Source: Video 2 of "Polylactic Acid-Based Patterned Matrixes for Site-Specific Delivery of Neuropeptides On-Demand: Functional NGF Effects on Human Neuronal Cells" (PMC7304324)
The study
The authors make a PLA film patterned with sealed microchambers (about 10 µm wide, 20 µm centre to centre), load them with NGF, embed gold nanorod aggregates in the walls, grow N2A cells on top and open chosen chambers with a focused 830 nm laser. The paper calls the cells human; N2A normally denotes a mouse neuroblastoma line.

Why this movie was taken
It follows differentiating N2A cells (low-serum medium, 37°C, 5% CO2) before and after chambers are opened in sequence. The grey transmitted-light image shows the regular array of round microchambers and the cells. Gridded colour boxes show movement measured by microparticle image velocimetry, as normalized velocity: blue is minimal, red maximal. The colour is an analysis overlay, not a fluorescent marker. Red circles mark opened chambers. Single panel; images every 10 min; printed clock from 0 to 43 h; scale bar 40 µm.

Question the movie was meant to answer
How do the position, movement and shape of the cells compare before and after nearby microchambers are opened?

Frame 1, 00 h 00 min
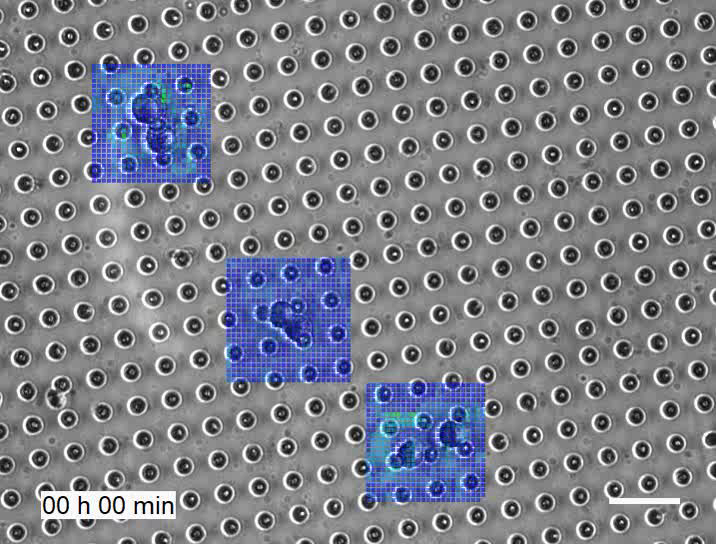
N2A neuroblastoma cells sit sparsely on a PLA sheet whose sealed chambers hold nerve growth factor. In low serum these cells tend to slow their division and move toward a neuron-like state, using actin-driven protrusion and microtubule extension to crawl and grow neurites. In responsive neurons, NGF binds TrkA and p75NTR, and TrkA signalling through PI3K and MAPK promotes survival and outgrowth; how strongly N2A cells respond depends on their receptor levels, which this movie does not report. Gold nanorods in the walls should turn the 830 nm light into local heat that breaches a chosen chamber. Free NGF would diffuse a chamber spacing within seconds, so a lasting directional cue probably needs slow leakage or retention on the film. The experiment asks whether cells move or reshape toward such a source.

No chamber is marked as opened, so this is the baseline. Three small groups are being tracked: an upper pair or cluster in contact, a central compact group, and a lower pair of separated bodies. All are rounded, without clear neurites, suggesting weak spreading or early differentiation. Measured motion is mostly minimal. Its slightly higher patches include fixed chambers and cell-free film, so they probably reflect background rather than migration.

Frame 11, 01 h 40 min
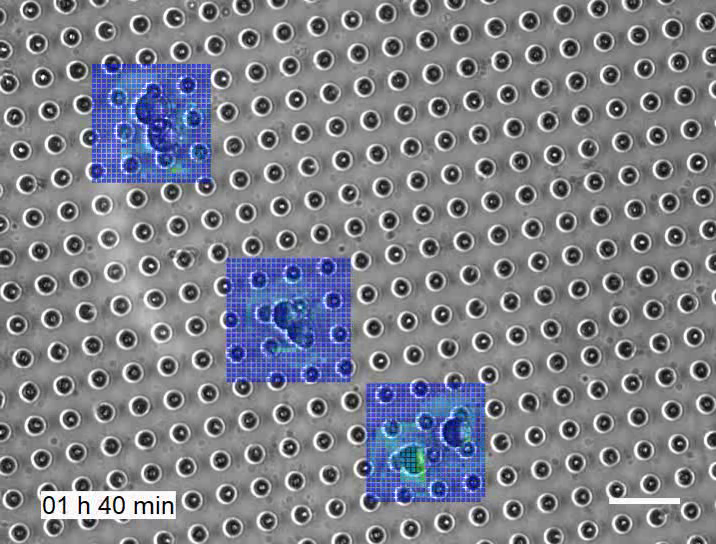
The N2A cells are active but not yet travelling: each group remodels in place, and no chamber is marked open, so this is still behaviour without a released NGF source. Measured motion rises briefly on the central group at about 50 min, then subsides. By 01 h 40 min, it is concentrated on the left-hand cell of the lower pair, which looks fuller and rounder than at the start. The upper cells stay in contact while the lower one changes outline. Relative to the chambers, bodies shift by only a few micrometres, well under one chamber spacing, and no clear neurite appears.

Short bursts without net displacement probably reflect actomyosin contraction and protrusions that fail to form lasting adhesions, perhaps because the cells grip the PLA weakly. Partial detachment or preparation for division could also round a cell. Strong signals over cell-free film and fixed chambers at 20–30 min again look like background, so only motion on the cell bodies is informative.

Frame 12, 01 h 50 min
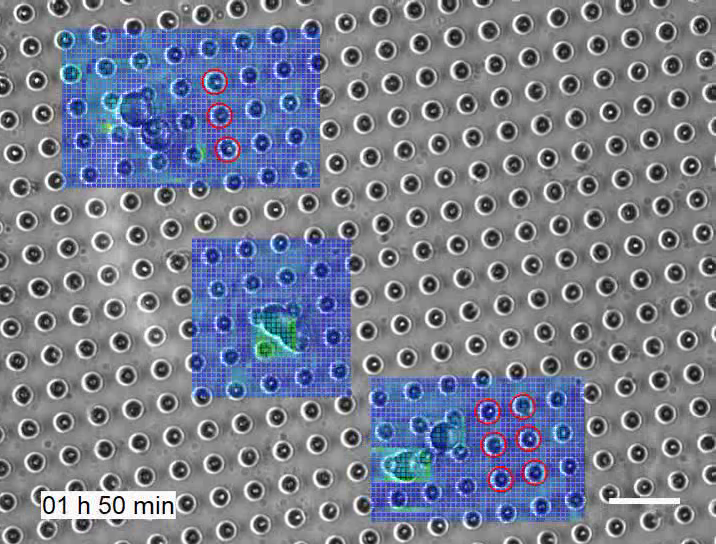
Nine chambers are now marked open, so the N2A cells are at the start of possible NGF exposure. Three lie in a column about two chamber spacings from the upper cluster, and six lie beside the right-hand cell of the lower pair. The central group has no marked chamber beside it, making it a useful internal comparison.

No attraction is evident yet. The upper cells stay rounded and in contact. The left-hand lower cell, already active before opening, lengthens mainly away from the opened chambers, while its neighbour, closer to them, barely moves. The central group changes outline and shows some of the strongest motion, which argues against reading this activity as a local NGF response; spontaneous contraction or disturbance during opening is likelier. The whole field also shifted by several micrometres, which can inflate measured motion.

TrkA signalling can begin within minutes in responsive neurons, but directed outgrowth usually takes longer.

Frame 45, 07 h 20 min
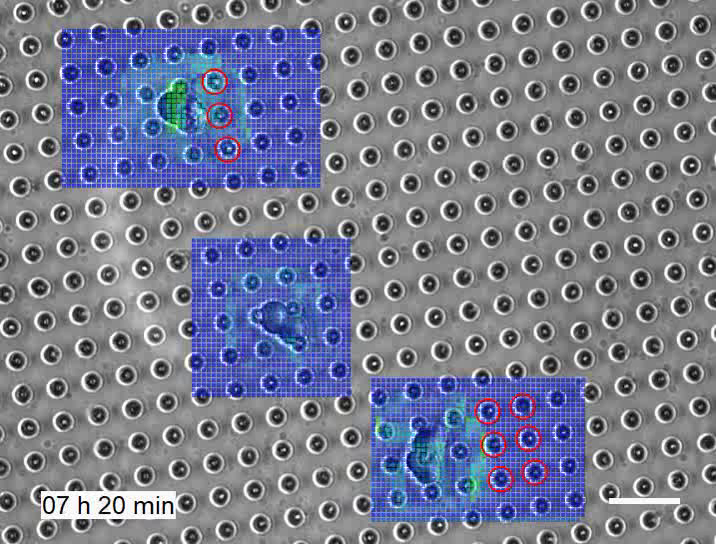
The upper N2A cells have begun to travel. They stay in contact, and between about 02 h 40 min and 04 h 40 min their arrangement turns from one diagonal to the other. They then line up side by side and advance until the leading cell nearly borders the opened column. The pair shifts roughly one chamber spacing in 5.5 h, about 3–4 µm/h against fixed chambers, and the trailing cell shows the strongest motion at the end. Cell adhesion and actomyosin traction probably let them move as a unit.

The lower cells behave differently. They close the gap between them and merge into one compact outline by 07 h 20 min. The right-hand cell retreats from the six opened chambers, so contact between cells seems to outweigh any attraction there. The central group reshapes without leaving its place.

One approach fits NGF attraction through retained or slowly leaking factor, but one group among three could also be wandering by chance. No clear neurite has formed.

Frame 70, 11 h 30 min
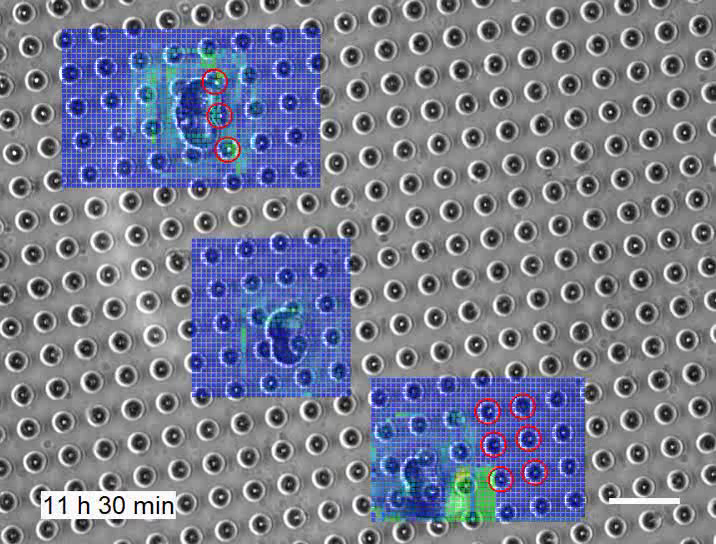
The upper N2A cells reach the opened column, turning repeatedly as they do so. Their group stays compact until about 09 h 20 min, then lengthens roughly parallel to the column by 10 h 00 min, swings to lie across it at 10 h 20 to 10 h 30 min, and turns parallel again by 11 h 30 min, when it borders the chambers. The forward shift is only several micrometres, slower than before. Two adherent cells pulling around one another by actomyosin contraction would turn like this; a retained NGF source or adhesion to the chamber rims could keep them close, but the swinging shows no steady alignment.

The lower cells show that their earlier merging was close contact, not fusion: two lobes are clear again by 08 h 00 min and pull apart around 10 h 50 min, when the cell farther from the opened chambers moves most strongly. The group ends roughly one chamber spacing from its start, no closer to the six openings. The intense motion beside them at the end covers film with no clear cell outline, so it is not evidence of attraction.

The central group rounds up, then bends into a bean shape, so remodelling does not require a neighbouring opening. NGF attraction remains unproven, and no neurite is clear.

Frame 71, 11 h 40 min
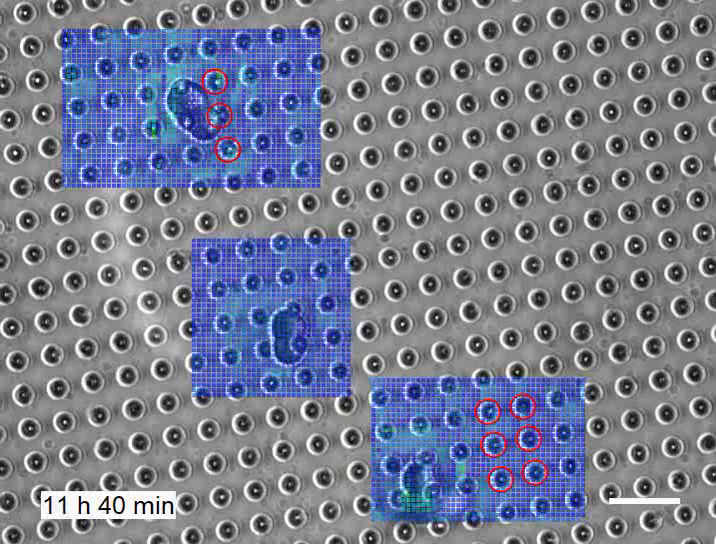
The upper N2A cells stay at the opened column but turn once more. In ten minutes the group shortens slightly, broadens and tilts, its lower end still against the openings while the upper end bulges away from them. Such quick rounding probably reflects actomyosin contraction with adhesion kept on one side. The group has not advanced further.

The central cells, with no opening beside them, also straighten from a bean into an upright oval, so shape change at this speed does not need a nearby NGF source. The lower group stays compact beside its chambers, with moderate motion now at its far end from the six openings. The intense motion over the film between them has gone without any cell moving there, which supports reading it as background. No neurite is evident.

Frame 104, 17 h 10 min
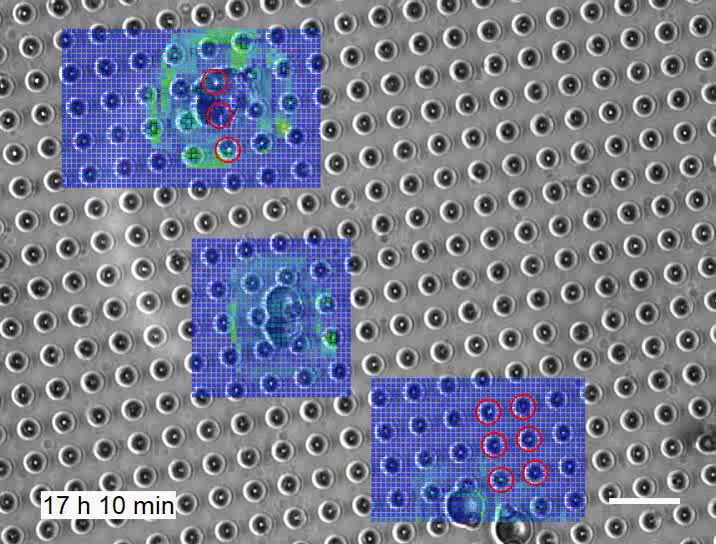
The N2A groups beside opened chambers now move most, while the central group without one reshapes almost in place. The upper cells do not go straight to the source: until about 13 h 30 min they drift along and slightly away from the column and loosen into two lobes. They then pass by the top opening, with one lobe crossing first, sit mainly on the far side at 16 h 20 min, and straddle the middle opening by 17 h 10 min. Crossing and returning fits a search around retained NGF, but also random crawling with intermittent rim adhesion.

The lower group reverses its retreat, shifting about 25–30 µm toward the nearest opening, mostly before 14 h 20 min. This weakens my claim that contact outweighed attraction. From about 15 h 40 min only one tracked cell remains inside the measured area, and it rounds up. Beside it, just outside, lies either its former partner or a newcomer, which changes from an elongated shape to a refractile sphere by 16 h 50 min. Two rounded cells suggest weak adhesion, stress or preparation for division. Another elongated cell first shows at the far border by 16 h 20 min.

The central group drifts only about 10 µm. The contrast favours attraction, but three groups cannot establish it, and no neurite is clear.

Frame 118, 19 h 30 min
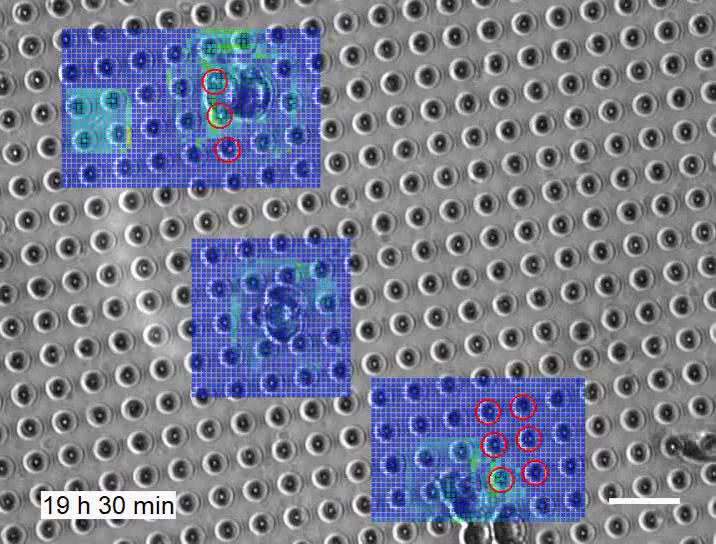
The lower N2A cells are probably dividing. The refractile sphere just outside their measured area, about 20 µm across at 17 h 30 min, is two equal, tightly apposed bodies ten minutes later. One rounded cell cleaving into two slightly smaller ones of similar total volume is what cytokinesis produces, so stress is unlikely. The tracked round cell beside it also gives way to two bodies between 17 h 10 min and 17 h 30 min. Division is likely there too, although two stacked cells sliding apart would look similar. The new pair stays stacked without advancing. Low serum has therefore probably not stopped every cell from cycling, and NGF has not either.

The upper cells keep crossing the opened column rather than settling on it. They shift toward the top opening by 17 h 30 min, straddle the column with a lobe on each side around 18 h 00 min, and lie mostly on the far side from 18 h 40 min, where they round into one compact group by 19 h 30 min. Remaining within about a chamber spacing fits retained NGF or rim adhesion holding otherwise exploratory cells.

The central group briefly looks two-lobed, then compacts in place. The elongated cell at the far border shuttles in and out, its tapered end toward the six openings some 80 µm away at the end; guidance at that range is speculative. No clear neurite has formed.

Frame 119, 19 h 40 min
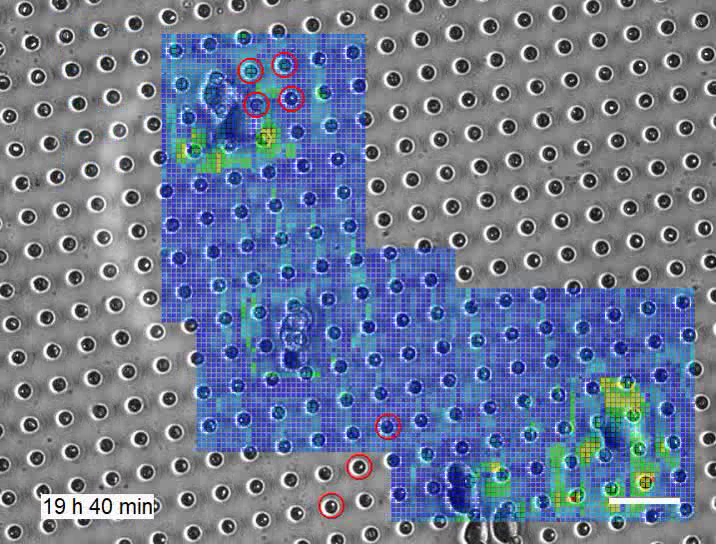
The experiment enters a second release: seven chambers are newly marked, four beside the upper N2A cells and three between the central and lower groups. The first nine lose their markers but presumably stay open; the new four adjoin the old column on its far side. The central group therefore stops being a clean unexposed comparison, although its nearest new opening is still about 60 µm away.

The upper cells have left the far side, where the four new openings now lie, and are seen as two cells in contact, one round and one darker and more spread, lined up along the original column. The central group lengthens into a lobed chain. The lower cells barely shift, while a dark cell appears about 45 µm inward from where the elongated cell was entering.

The upper cells cover about 15 µm and the dark cell, if it is the same one, far more in a single step, much faster than the few µm/h seen earlier. Detachment, drift or an unrecorded pause for laser opening is likelier than crawling. Refocusing and a redrawn measurement area also raise motion over bare film, so none of this yet shows a response to the new NGF.

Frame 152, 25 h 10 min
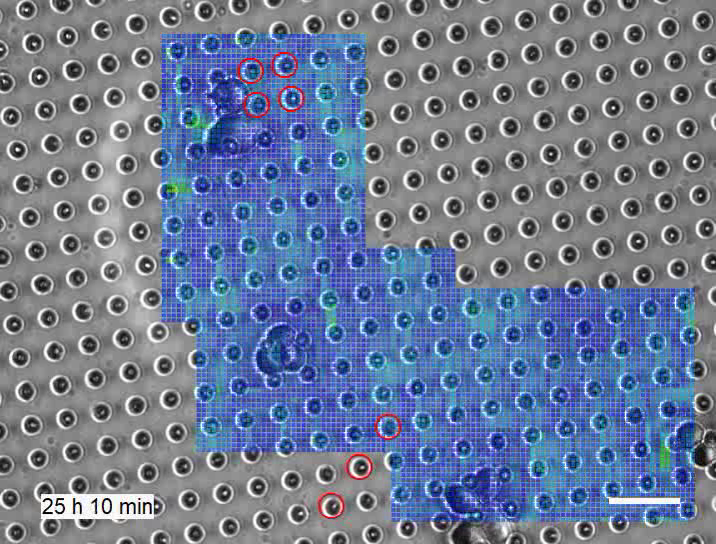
The second release does not draw the N2A groups steadily toward the new openings. The upper pair stays on the near edge of the four new chambers, but its contact is already loosening: the darker cell spreads and stretches, and a gap opens between it and its round partner around 22 h 00 min. They touch again by 22 h 40 min, line up along the original column at 23 h 20 min, compact against the nearest new opening at 24 h 20 min, then separate into two lobes without entering the block. Weak cell–cell adhesion being made and broken while each cell pulls on the film would do this; rim adhesion or retained NGF could keep them nearby.

The central cells shorten from a chain into a broader, many-lobed cluster and drift about 10 µm, no nearer their closest opening. The lower cells broaden against the refractile cells beyond the measured area, slightly away from the three new openings, so cell contact may count for more here. The dark cell moves back outward some 35–40 µm by 20 h 40 min and then lingers at the border, suggesting weak attachment. It looks like one large round body at 24 h 30 min and several by 25 h 10 min, which could reflect division or arriving neighbours. No neurite is clear.

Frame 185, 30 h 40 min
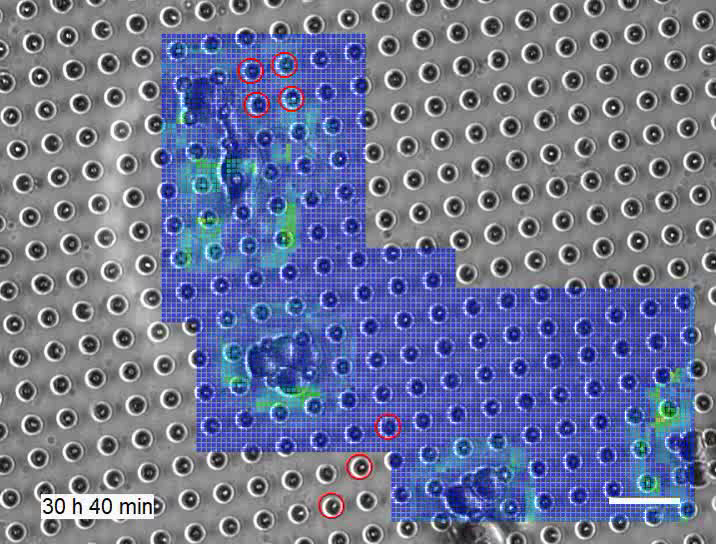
The upper N2A cells now take on a more neuron-like shape. By 26 h 00 min they have parted again, this time for the rest of the interval, into a round cell and a spread one. The spread cell lengthens into a spindle by 28 h 50 min, and by 30 h 40 min its body has moved about 20 µm away from the four marked openings. A thin process some 20–30 µm long links it back toward the rounder cell, and its opposite end tapers.

This is the first neurite-like extension, perhaps actin-led growth stabilised by microtubules, but a tether or retraction tail drawn out as the body moves off would look the same, and the process points back along the cell's own path. Its direction does not favour the newest NGF source: it lies alongside the four openings, not into them.

The central cluster alternates between elongated and compact before broadening into several lobes in place, while the lower group hardly travels. The measured motion over bare film rises and falls with small jumps of the whole picture, frequent up to about 27 h and again at 29 h 20 min, so only contrast on the cell bodies says anything about motility.

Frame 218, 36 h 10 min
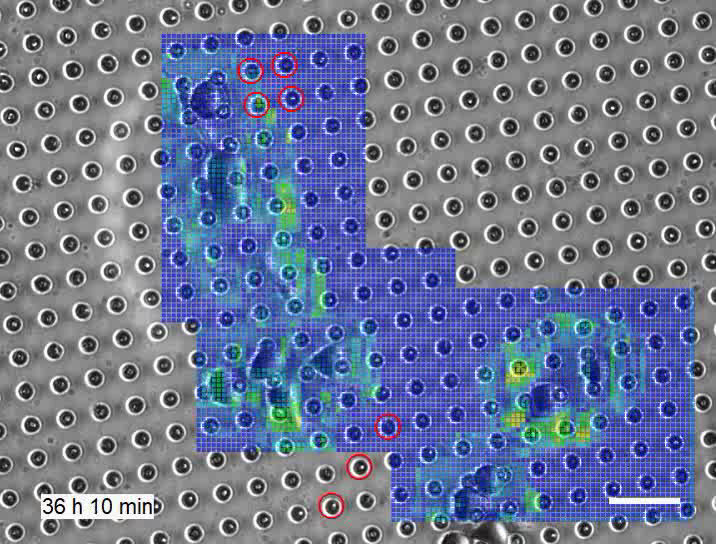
The central N2A cluster is scattering. A cell parts from its left side by 31 h 40 min, and by 36 h 10 min at least four bodies cover about 70 µm instead of 40 µm, some angular or tapered. The earlier lobes were therefore probably separate cells. Stronger grip on the film, weaker mutual adhesion or division could explain this, but they spread in several directions without collectively approaching their nearest marked opening.

The upper spindle keeps its thin link toward the rounder cell until about 33 h, then shortens and reshapes, its body ending some 10 µm sideways. As the process loses its clear outline, a transient tether is at least as likely as a neurite.

The cells at the far border leave view around 31 h 00 to 31 h 40 min, and cell material re-enters from 32 h 20 min. By 34 h 00 min it shows two spread, elongated bodies with drawn-out tails, and the material moves roughly 50 µm by 34 h 50 min before slowing and parting into two cells. Spread outlines imply grip on the film, while bursts this fast suggest that grip is intermittent; the route does not lead to the marked openings. The lower group hardly travels, so no consistent attraction to released NGF emerges.

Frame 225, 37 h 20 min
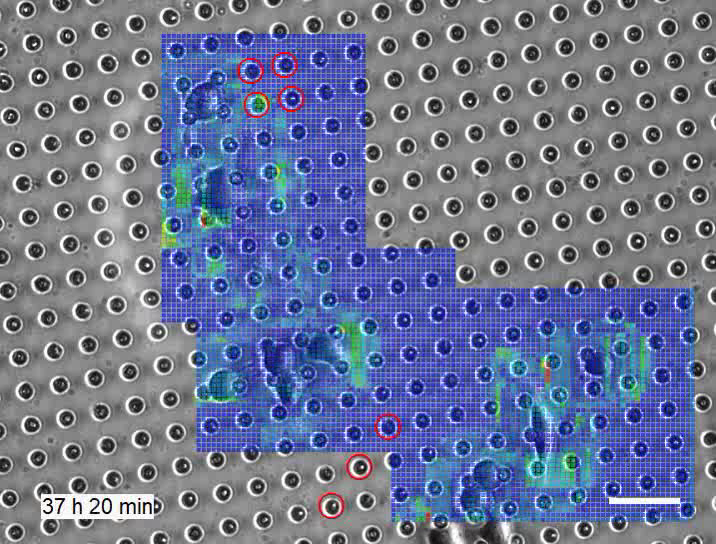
The N2A cells now move as individuals, and the fastest is one of the two that came in from the far border. It stretches into a spindle about 35 µm long and shifts roughly 18 µm toward the lower group, while its companion only rounds and turns almost in place. The stretching and directed shift suggest adhesion with active traction rather than loose drift. Its path does not head for the three marked openings. It does run alongside the outer column of the six chambers opened in the first release, ending within about 10 µm of it. After some 35 h little NGF may be left there, so retained factor, rim adhesion, neighbour contact or chance could all account for this.

The upper spindle crawls about 10 µm away from the rounder cell and the four openings. Its body advances first, leaving a tapered tail that shortens around 37 h 10 min, as expected when actomyosin pulls in a trailing edge.

The central cluster's scattering pauses: its angular cell fans out, with a burst of motion around 36 h 40 min to 37 h 00 min, and stays beside the middle pair, which draws closer together. No persistent neurite is clear.

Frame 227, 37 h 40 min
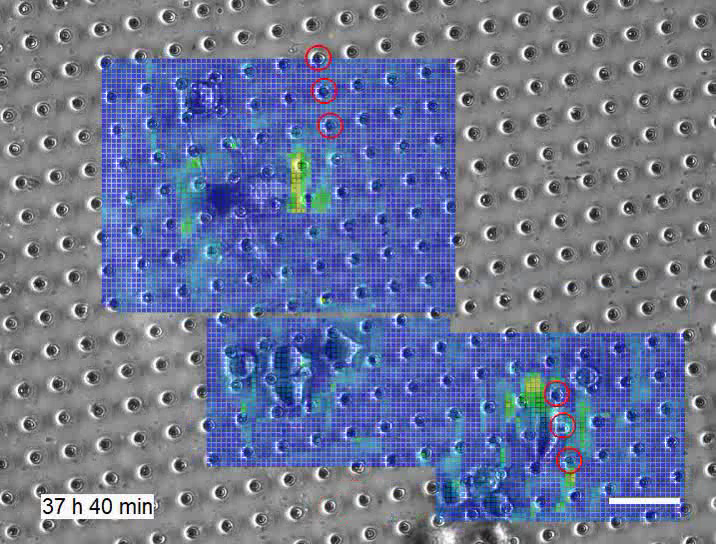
The experiment enters a third release: six chambers are newly marked, three some 60–70 µm to the side of the upper spindle and three within about a chamber spacing of the lower spindle. The earlier seven lose their markers but presumably stay open. The new upper column adjoins the block of four, and the new lower one adjoins the first six, so NGF may now reach the N2A cells from old and new sources together.

The 37 h 30 min picture repeats the one before, so it says nothing about the cells; the next picture shows several rearranged in one unwatched step. The upper spindle broadens sideways, roughly toward the new column, while the rounder cell holds its place. The central outlier comes about 15 µm back toward the middle pair, and the angular cell shifts the other way. The lower spindle keeps its place and grows a sharper taper; its companion rounds.

Jumps this size in one step far exceed the earlier few µm/h. An unrecorded pause for laser opening is likelier than an instant response. Refocusing also changes the outlines and may reveal thin cell edges that were invisible before, so the cells here are best read as a new baseline.

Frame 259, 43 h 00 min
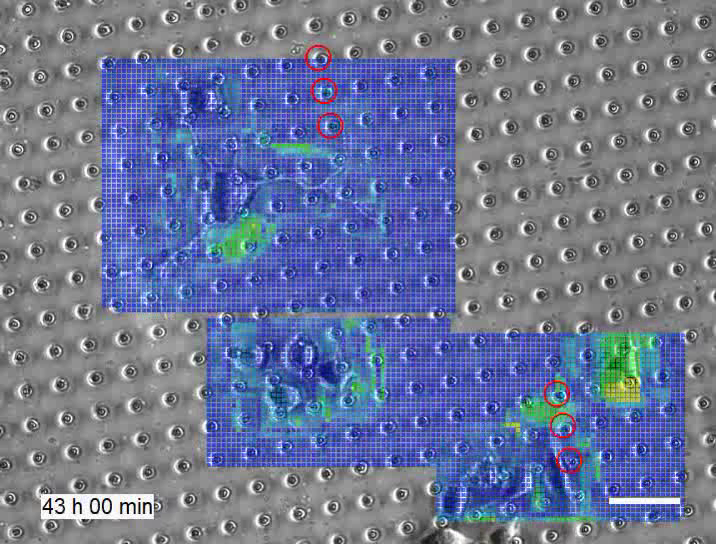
The upper N2A spindle cell now takes on a neuron-like, multipolar shape. It stays compact and broad until about 38 h 30 min, then sends a process toward the rounder cell by 39 h 30 min. Toward the new column it spreads a broad front from about 39 h, which narrows into a process by about 40 h 20 min; one on the opposite side is visible soon after. By 43 h 00 min the column-side process spans about 50 µm and forks, while the opposite one runs some 60–70 µm. Growth over cell-free film argues against a pulled tether, so these are the movie's best neurite candidates; growth cone actin with microtubules filling in behind probably builds them.

One branch ends about 25 µm from the nearest marked opening, but the opposite process points away, which suits general NGF-supported or low-serum differentiation better than strict guidance. Differentiating N2A cells in 2% serum also grew axon-like processes on and off similar arrays loaded with glutamate instead of NGF [PMC6873774].

The lower spindle slides about 30 µm along its opened column to just beyond the last opening, mostly by 40 h 20 min, and draws out a long, narrow end toward the border of the measured area, either a second process or a trailing edge. Its companion lengthens and moves roughly 20 µm away, and the central cells only rearrange. Outgrowth increased after release, but without an unloaded control or a consistent direction, NGF attraction remains unproven.

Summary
N2A cells crawl and extend processes through actin protrusion, actomyosin traction and microtubules; where TrkA is present, NGF can promote outgrowth. Before opening (to 01 h 40 min), three rounded groups remodelled in place. After nine chambers opened at 01 h 50 min, the upper cells reached their opened column by 11 h 30 min, turning as they went, then crossed and recrossed it until 19 h 30 min. The lower cells first retreated from their openings, then came back; at 17 h 10 to 17 h 40 min two rounded cells there each gave way to two, probably by division. The central group, with no nearby opening, mostly changed shape in place. A second release at 19 h 40 min drew no group steadily inward. Instead, the cells became more individual: the upper pair came apart briefly at 22 h and again by 26 h, and the central cluster scattered between 31 h 40 min and 36 h 10 min. After the third release at 37 h 40 min, one upper cell grew several long processes by 43 h. These are the best neurite candidates, probably reflecting differentiation, whether driven by NGF, low serum or both.

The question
The movie answers this partly. It clearly shows change: rounded cells that shifted only a few micrometres before opening (00 h 00 min to 01 h 40 min) later travelled tens of micrometres, separated and extended processes (11 h 30 min, 36 h 10 min, 43 h 00 min). It does not show that released NGF caused this. The baseline lasts under two hours against about 41 afterwards, and no unloaded chambers serve as a control; N2A cells in low serum also grew axon-like processes on glutamate-loaded arrays [PMC6873774]. Attraction is best supported by the upper approach and the lower return by 17 h 10 min; it is weakened by the early lower retreat, the second release and processes growing in opposing directions. Cells jump in the single steps across the second and third openings, probably because time passed unrecorded, so those steps are not responses. Measured motion over bare film rises when the whole picture jumps, so cell outlines are better evidence.

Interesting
First, one upper cell became multipolar while its rounder neighbour did not (43 h). This could reflect unequal TrkA levels or readiness to differentiate. I am fairly sure of the shape, unsure of the cause. Staining for βIII-tubulin and TrkA, with a TrkA inhibitor and empty chambers, would test it.

Second, the upper and central groups changed from cohesive clusters to separate cells (22–36 h), although the central one had no opening close by. Weaker cell–cell adhesion, stronger grip on the film, division adding cells or diffuse NGF could explain this. I am moderately confident of the dispersal. Cadherin and focal-adhesion reporters with a nuclear marker to count divisions, compared with never-opened films, would separate these causes.

Third, the upper cells stayed near their opened column for hours while crossing it (about 11–19 h). Rim adhesion or retained NGF could hold them there; with one group, chance remains possible. Tracking many cells beside opened empty, opened loaded and sealed chambers, with labelled NGF, would tell them apart.

